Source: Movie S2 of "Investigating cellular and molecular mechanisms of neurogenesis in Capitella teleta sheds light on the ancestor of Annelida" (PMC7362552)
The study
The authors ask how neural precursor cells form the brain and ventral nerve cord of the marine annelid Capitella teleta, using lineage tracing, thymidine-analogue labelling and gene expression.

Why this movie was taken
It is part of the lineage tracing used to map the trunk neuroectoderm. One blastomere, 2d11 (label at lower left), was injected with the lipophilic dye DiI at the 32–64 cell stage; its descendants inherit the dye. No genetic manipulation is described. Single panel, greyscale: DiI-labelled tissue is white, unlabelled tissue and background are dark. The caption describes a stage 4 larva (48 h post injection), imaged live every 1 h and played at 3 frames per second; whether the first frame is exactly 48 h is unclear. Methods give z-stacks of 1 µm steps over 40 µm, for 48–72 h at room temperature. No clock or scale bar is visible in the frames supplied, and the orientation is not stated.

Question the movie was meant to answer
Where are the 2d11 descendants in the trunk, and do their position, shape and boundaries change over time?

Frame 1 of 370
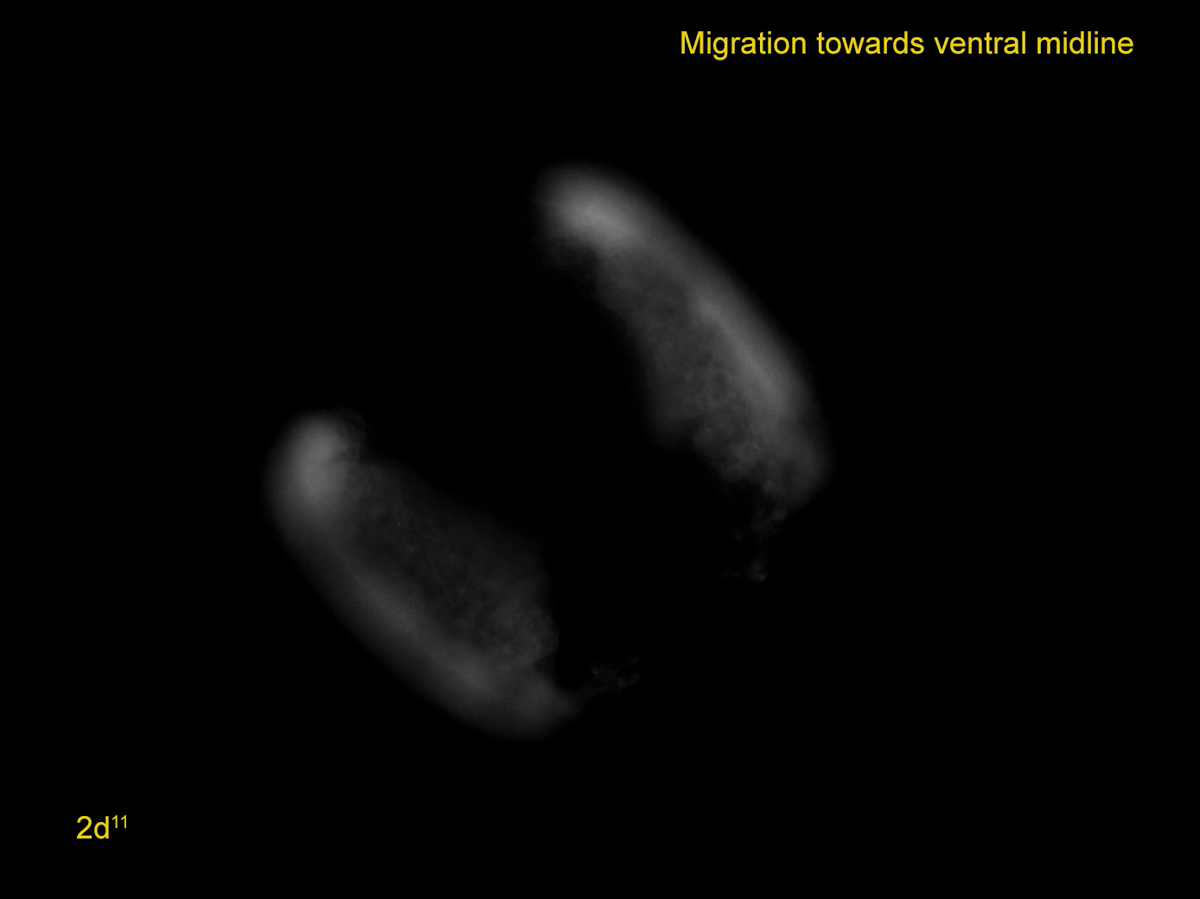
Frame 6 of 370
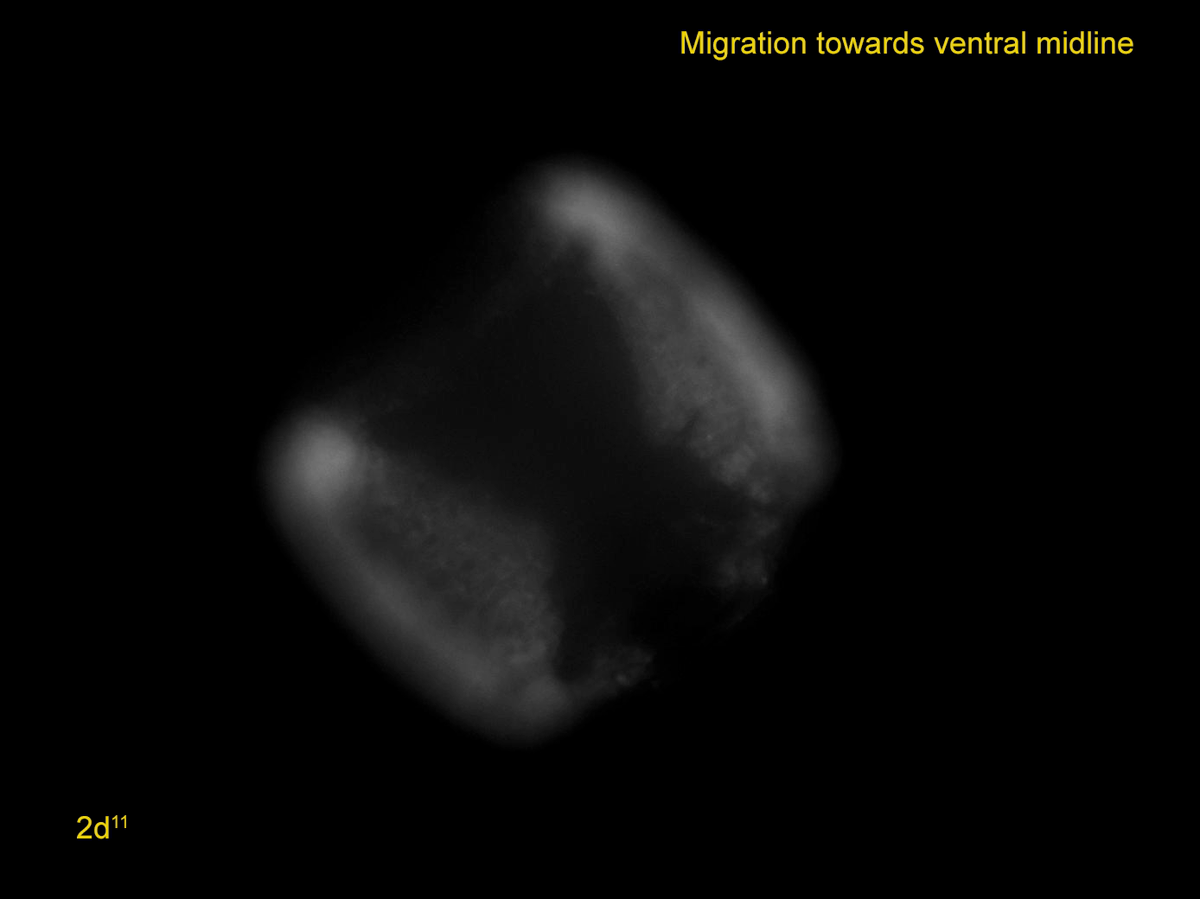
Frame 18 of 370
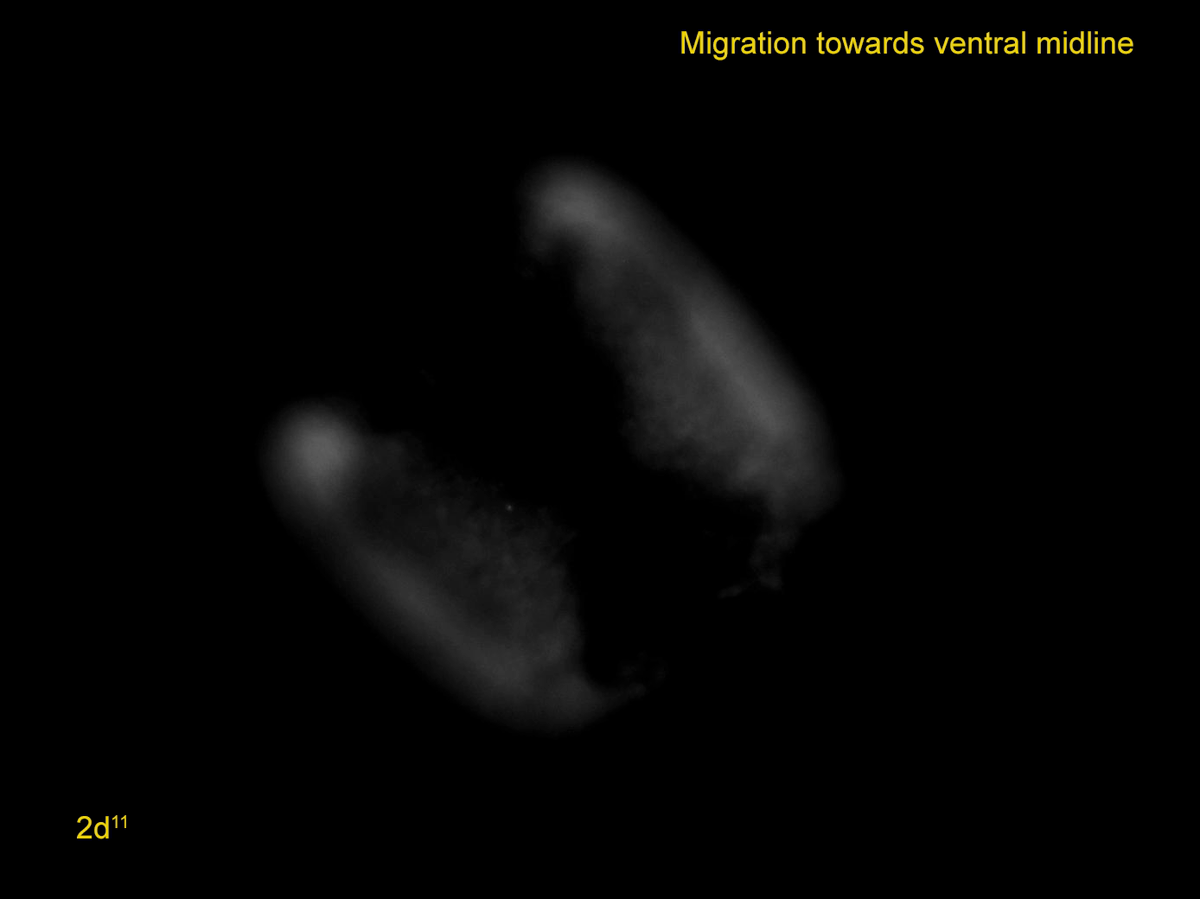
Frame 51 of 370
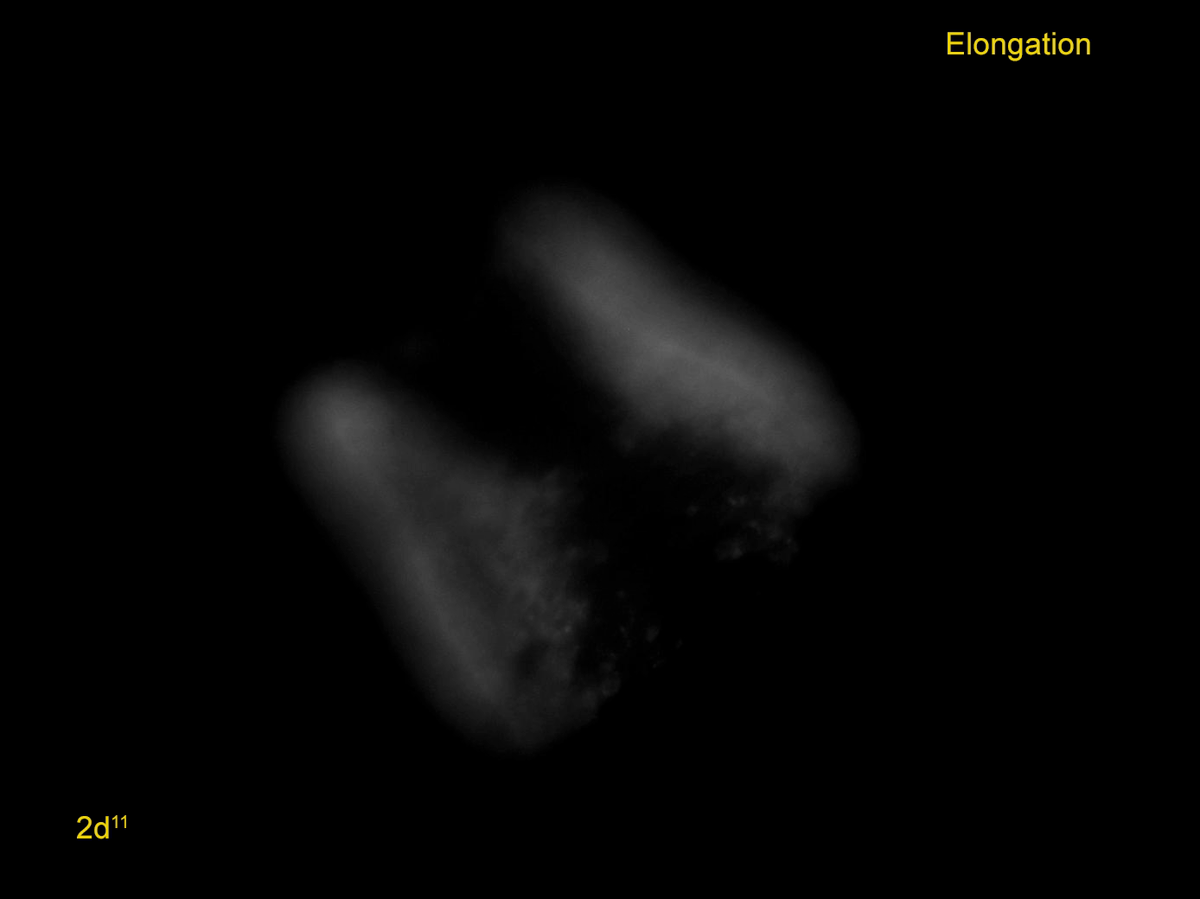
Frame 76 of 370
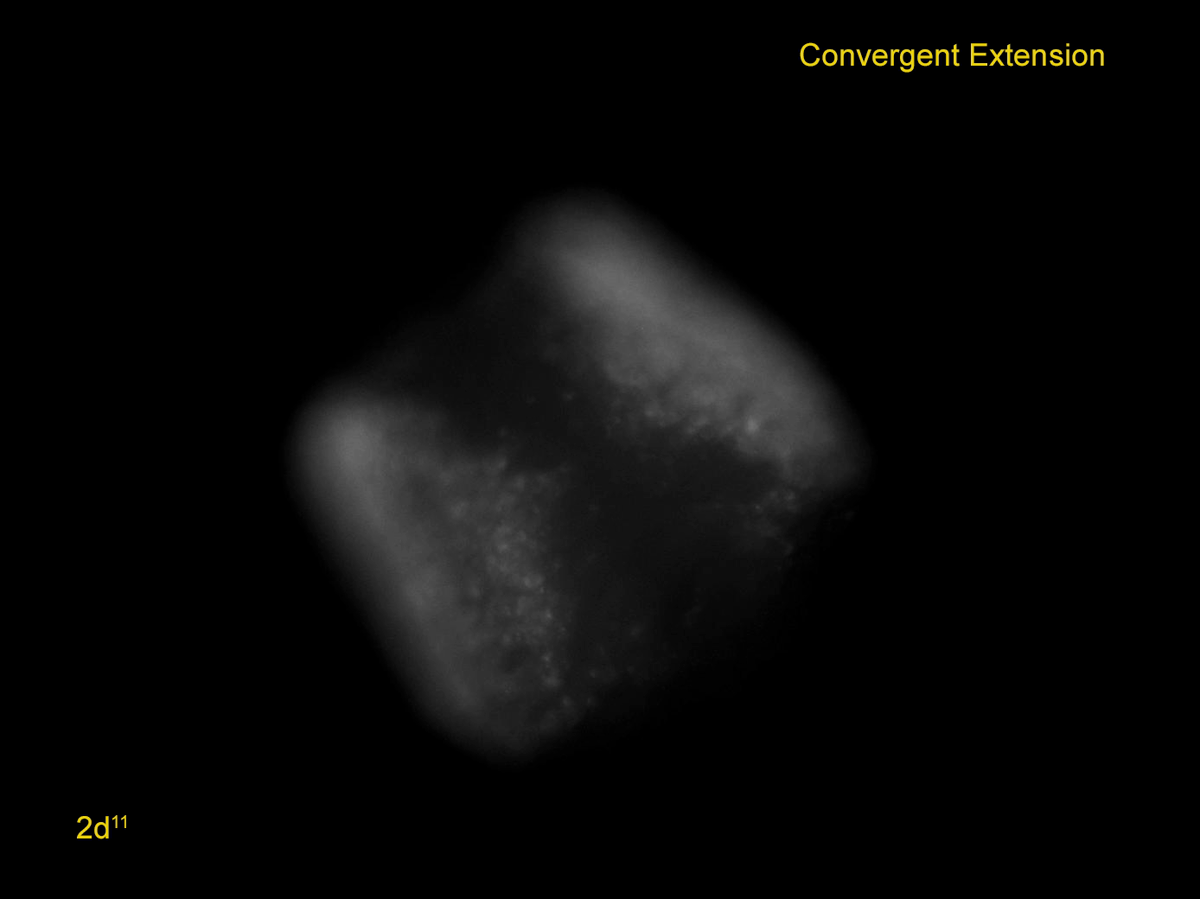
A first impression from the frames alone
Convergence happens early, and continues while the flanks switch from lengthening to shortening. Seen: the mid-trunk gap falls to about half its starting width by frame 51. The flanks first lengthen by about 13-16% (to about frame 31), then return to near their starting length while the gap keeps closing. Later phases titled convergent extension show neither sustained narrowing nor lengthening. Inference: two processes may follow each other, an intercalation-like phase and then bending, constriction or body-wall contraction. This timing differs from the movie's own phase titles.

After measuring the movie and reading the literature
Early midline approach; lengthening-then-shortening unexplained in one larva
In two of two filmed worm larvae the two halves of the future nerve-cord skin draw together during the first several hours, but the accompanying 'lengthen then shorten' appears in only one larva and cannot be separated from tilting of the animal, so it does not show two successive tissue mechanisms.

What could not be tested comes first: without the z-stacks, the animal's pose in 3D, neighbour exchange and contraction cannot be measured. The mechanism in the finding is therefore open, and the evidence available does not favour it.

In Capitella the skin that will form the nerve cord starts as two flanks and moves to the ventral midline. The 2d11 movie holds 59 distinct images, so frames 1-51 are nine time points. Its gap narrows to 45-67% of the starting width, depending on how the edge is drawn. Dye texture, tracked by a method that recovered a known synthetic strain, gives closing of 28-33 px by frame 14, about 45 px by frame 31, almost none to frame 43, one jump of 15-19 px at 43-51, then little more. Movie S1 closes by about 78 px in its first 9 h and then little. Early closing is thus seen in 2 of 2 movies, one animal each. It does not continue smoothly while the flanks shorten.

In the main movie both flanks lengthen by 14-18% by frames 26-31 and return near the start by frames 56-64. In S1 one flank lengthens about 11% and the other shortens about 4%, with no reversal: 1 of 2.

Evidence cuts both ways on cause. Against intercalation in the labelled sheet, strain inside it shows no consistent narrowing. Against simple whole-trunk narrowing, the outline stayed at 499-507 px until frame 14, when most early closing was done. In favour of a pose change, the 39-43 step looks like a roll, and the outline ends shift without a change of total length, though brightness confounds the latter. Against pose, a roll cannot shorten the long axis, the shortening starts before the roll and continues after it, and the loss of fine detail at frame 51 partly tracks black level. Pitch remains my leading guess for much of the reversal, at about 55%; real elongation follows at 32%.

The paper already reports ventral movement and shows it in fixed animals. Its convergent extension refers to the neurotroch, unlabelled here, so lack of narrowing under that title is no contradiction. The reader is right that the title 'Elongation' covers net shortening in projection. The nearest other work reports later narrowing and extension in fixed larvae.

Conclusion: early closing is real and already described. The length reversal is real in projection, in one animal, and its cause is unresolved. DIC landmarks and 3D surfaces from the raw stacks would settle it.

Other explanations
1. Real elongation and narrowing of the whole trunk, with or without a later pose change: about 32%. For: +14-18% length and about -11% outer width by frame 31; body narrowing and extension is known at stages 5-6. Against: the outline narrows only at 14-18, after most early closing; S1 closes with flat outer width and no both-flank lengthening.

2. The reader's sequence, intercalation then bending, constriction or contraction: about 10%. For: apical F-actin spots at stage 4; shortening over several steps. Against: no consistent narrowing inside the sheet; absent in S1 (0 of 1). Neighbour exchange and drug tests cannot be run; no cells are outlined. Muscle contraction is neither shown nor excluded; the paper has muscles beginning to develop around stage 5.

3. Display or threshold artefact alone: about 3%. Black level changes between stills, but texture flow shows closing and lengthening independently.

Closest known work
Nearest: PMC7362552 (source, passages opened): same tissue, same ventral movement, same animals' movies; lacks kinetics and the length reversal.
PMC4498530 (passages opened): narrowing and extension of the C. teleta body and nerve cord from stage 5 to 6, connectives compared at stages 4 and 5; fixed, no shortening.
PMC2949861 (passages opened): 2d lineage fate map, no dynamics in the passages read.
PMC5539756, PMC11067212 (passages opened): gene expression and BMP manipulation; no live closing measure in the passages read.
Searches returned no live measurement of this event. Left as new: only the timing curve in two animals and an unexplained length reversal in one.

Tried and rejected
My first draft attributed much of the closing to narrowing of the whole trunk: withdrawn, because outer width was flat to frame 14 while 28-33 px of closing had already occurred, and flat in S1. Sharpness as proof of a focus shift: downgraded, as it tracks black level. Absolute thresholds alone: rejected for the same reason. Steepest-edge length: unstable on the right (319-448 px). 40 px flow window after frame 43: right-flank fit fails (0.60). Whole-outline length: brightness-confounded. Edge-based gap after about frame 106: edge breaks into puncta.

